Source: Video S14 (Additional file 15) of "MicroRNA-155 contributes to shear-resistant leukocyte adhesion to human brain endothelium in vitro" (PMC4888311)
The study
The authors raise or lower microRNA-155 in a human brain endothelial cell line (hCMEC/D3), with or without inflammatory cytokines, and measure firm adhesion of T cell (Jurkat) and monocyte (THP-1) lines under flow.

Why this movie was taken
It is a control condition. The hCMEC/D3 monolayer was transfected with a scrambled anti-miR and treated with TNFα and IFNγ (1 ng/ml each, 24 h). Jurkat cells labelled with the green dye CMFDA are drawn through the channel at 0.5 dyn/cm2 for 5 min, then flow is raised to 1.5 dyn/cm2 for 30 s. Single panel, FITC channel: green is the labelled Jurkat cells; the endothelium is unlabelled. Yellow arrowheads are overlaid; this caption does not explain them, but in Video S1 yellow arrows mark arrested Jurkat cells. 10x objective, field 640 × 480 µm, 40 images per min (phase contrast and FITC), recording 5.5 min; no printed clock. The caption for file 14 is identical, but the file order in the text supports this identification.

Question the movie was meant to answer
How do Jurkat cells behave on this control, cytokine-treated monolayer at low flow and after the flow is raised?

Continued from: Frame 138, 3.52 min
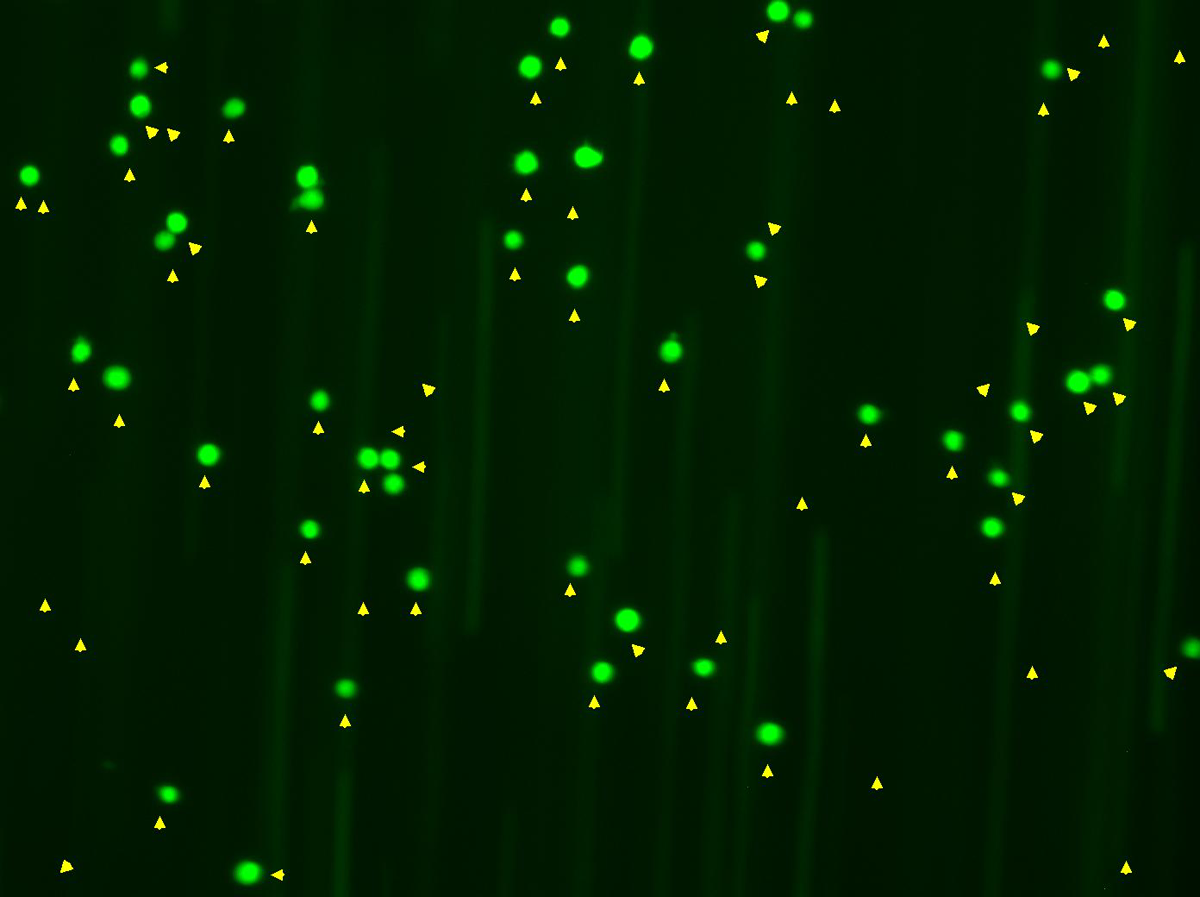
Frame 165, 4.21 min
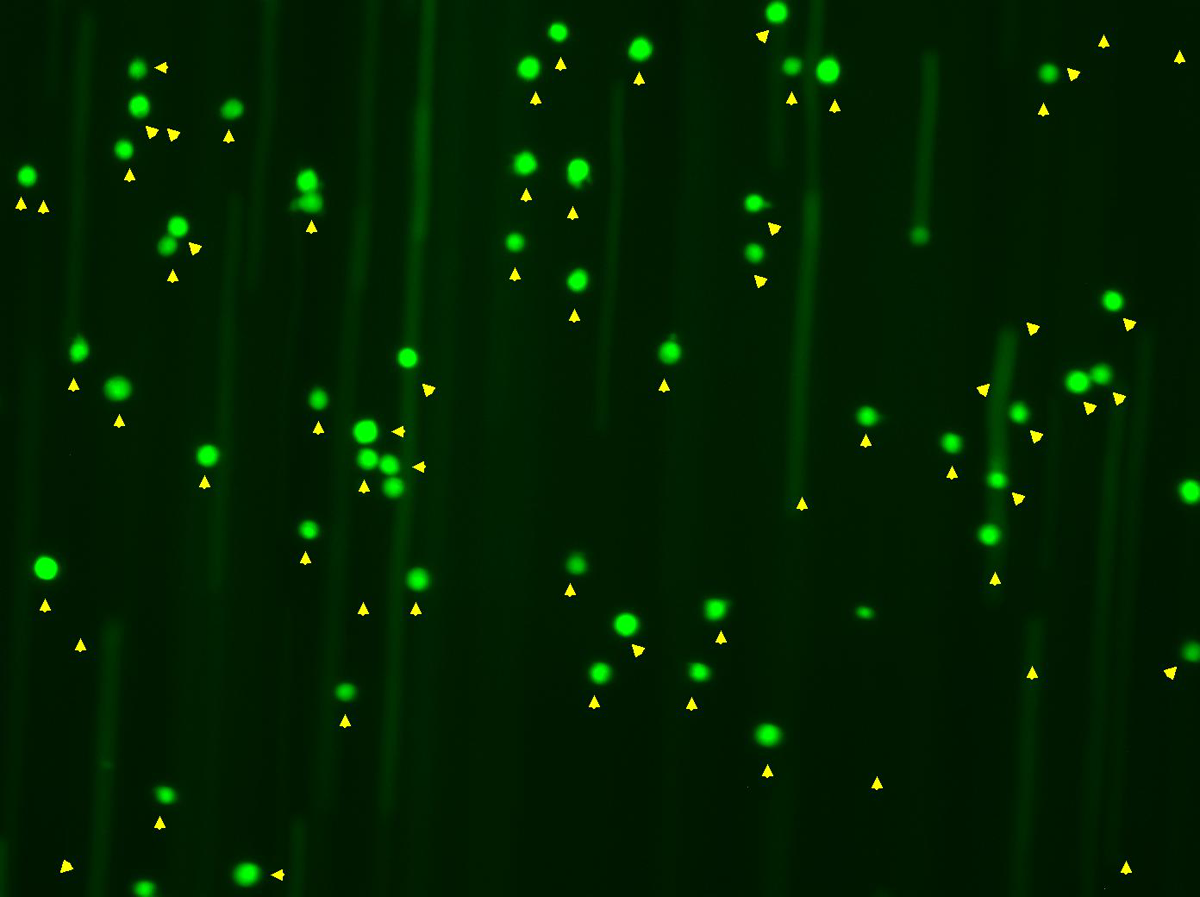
The inflamed endothelium keeps capturing T cells at the same steady pace: held Jurkat cells rise from 47 to about 55 in 41 s, again eight arrivals, and all 47 earlier cells remain. One newcomer touches the first group, while others settle in open areas, so contact with held cells may help capture but is not required.

New attachments again creep and then slow. A newcomer upstream of the first group advances about 16 µm, mostly in its first 6 s. An older cell near the upstream edge moves about 26 µm, at a declining rate, and is nearly still by the end, as expected if integrin bonds accumulate. One elongated body, probably a doublet, swings its smaller lobe downstream and then holds, so drag can turn it without breaking its anchorage.

Some contacts still fail: two sharp cells at 3.65 min are gone 6 s later. One counted newcomer, at the side edge, apparently slid about 36 µm in 6 s, so its arrest is unproven.

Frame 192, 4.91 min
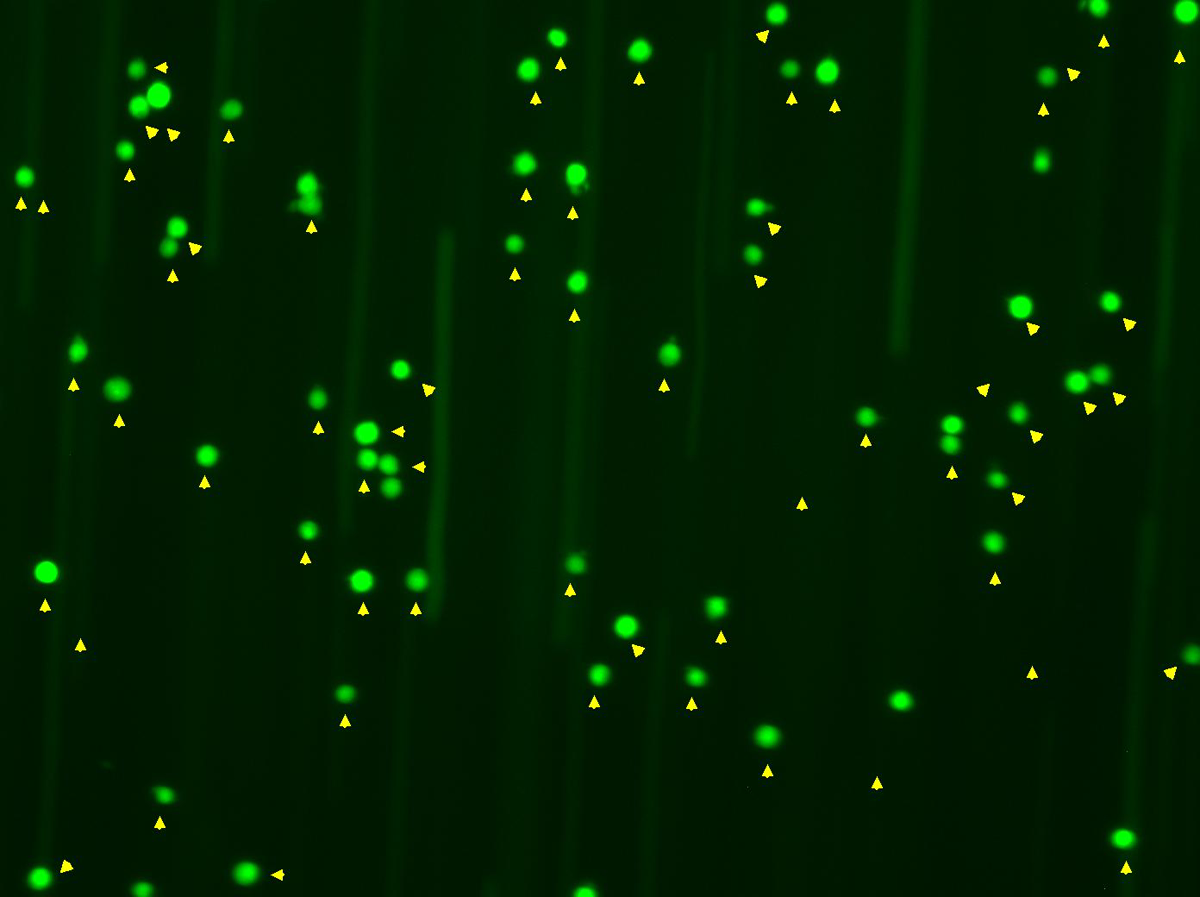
The inflamed endothelium is still accumulating T cells as the low-flow period nears its end: held Jurkat cells rise from about 55 to 63 in 42 s. Nine newcomers outweigh the loss of the doubtful side-edge cell, which slid on downstream and was gone within 7 s. The modest rise in arrivals could be chance. Streaks about 205 µm long resemble earlier near-wall ones, so flow does not yet appear raised.

Two newcomers lodge against held cells and the others in open areas. Established cells mostly shift less than 5 µm, so their bonds, probably VLA-4 and LFA-1, still balance the drag.

Two further cells are attached without being arrested. One travels about 90 µm downstream in 35 s, including a 47 µm burst within 7 s, then slows to roughly 1 µm/s. The other, in an upstream corner, came up against a held cell at 4.81 min, slipped past it and rolled about 65 µm in 6 s, roughly 11 µm/s; it is still moving. Bonds probably keep breaking and re-forming without securing them. Another sharp cell appeared at 4.57 min and left that spot within 7 s, either released or carried on to a later arrest site. The newest captures are still untested by higher shear.

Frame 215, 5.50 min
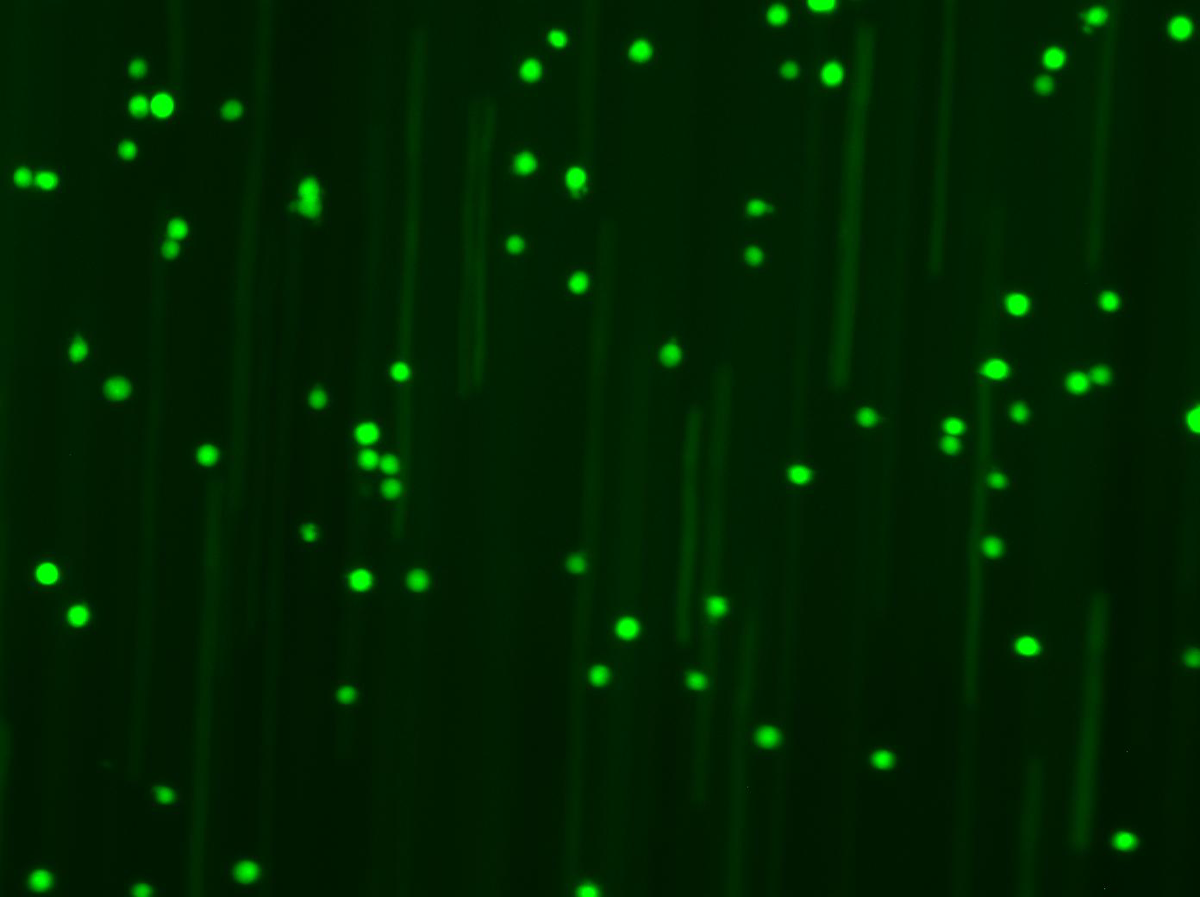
The inflamed endothelium is still adding T cells: held Jurkat cells rise from about 63 to 71 in 35 s, with eight arrivals, two of them cut by the field edges, and no established cell leaves. The rolling cell in the upstream corner does let go: it moves at about 19 µm/s, brushes another held cell and is gone by 5.01 min. The slow traveller covers another 31 µm; it nearly stops around 5.3 min, then jumps 12 µm between 5.42 and 5.45 min.

That jump follows a disturbance of the flow. In the single image at 5.42 min, passing cells are drawn as rows of regularly spaced beads instead of smooth streaks, so their motion was probably pulsed. Held cells keep their brightness, which argues against flickering illumination, and most shift about 0.2 µm upstream and return by the next image; this could be elastic recoil as drag fell, though a whole-field shift is possible. The same beading appears at the same image in the matching unstimulated recording, so it is probably a change made at the pump.

Flow should have tripled at 5 min, yet near-wall streaks stay about 150–270 µm before and after, and the steady brightness of held cells argues against a shorter exposure. Sustained resistance to 1.5 dyn/cm2 therefore cannot be judged.

The remaining empty arrowhead sites are now occupied, supporting these as markers of final arrest.

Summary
Cytokine-treated brain endothelium captures T cells from flow by turning brief contacts into bonds that resist drag, probably VLA-4 on VCAM-1 and LFA-1 on ICAM-1; on other cytokine-treated human brain endothelia, stopping T-cell arrest needed block of both α4 and β2 integrins [PMC10204262]. The first image, with blurred round cells, probably precedes the run. The field then stayed dark until labelled cells arrived at 1.33 min. The first three were held by 1.67 min, having braked within about one exposure. Held cells then rose to about 13 (2.11 min), 32 (2.57 min), 41 (2.83 min), 47 (3.52 min), 55 (4.21 min), 63 (4.91 min) and 71 (5.50 min). Capture was fastest around 2.1–2.8 min, at about 40 cells per minute, then fell to about 12–14 per minute although cells passing near the wall were as frequent as before, so falling delivery does not explain the slowdown. Many captured cells crept a few to tens of µm before nearly stopping, as expected if bonds accumulate. Some contacts failed within seconds, one cell rolled past held cells and let go, and many passed unbound, but few established cells left.

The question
The movie answers partly. At low flow the answer is clear: Jurkat cells arrest readily on this control monolayer, often after a short creep, and most stay. The count rises from 3 to about 71 between 1.67 and 5.50 min while nearly all earlier cells persist; a roller and a slow traveller show that not every capture is firm. Behaviour after a sustained flow increase is not answered. Flow should triple at 5 min, yet streaks are no longer at 5.50 min than before, and held-cell brightness shows no sign of a shorter exposure. At 5.42 min passing cells appear as beads for one image, probably a brief pulsing of flow as the pump was changed; no established cell left, and the slow traveller then jumped 12 µm. This movie alone cannot show the effect of microRNA-155 or cytokines, though the matching unstimulated control recording ends with only about four held cells.

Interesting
1. Attachments creep in steps before holding: the pair beside the first single cell moved about 27 µm between 2.57 and 4.21 min. Rear bonds may break before new ones take the load. Confidence in the creep is high, in the mechanism low. Test with VLA-4 or LFA-1 blocking antibodies and faster imaging.

2. Capture slowed about threefold after 2.83 min without fewer near-wall passers and with most of the endothelium empty. The stickiest cells may arrive first, or the richest ligand patches may fill; some newcomers do lodge against held cells, but others settle in open areas. Confidence in the slowdown is high, in the cause low. Compare arrest sites with VCAM-1 and ICAM-1 maps, and reload unselected cells later in a run.

3. Most held cells shifted about 0.2 µm upstream in the one image with beaded streaks (5.42 min), then returned. This could be elastic recoil of anchored cells when drag fell, or a whole-field shift. Confidence is low. Test by stopping flow while tracking cells against fixed beads on the endothelium.

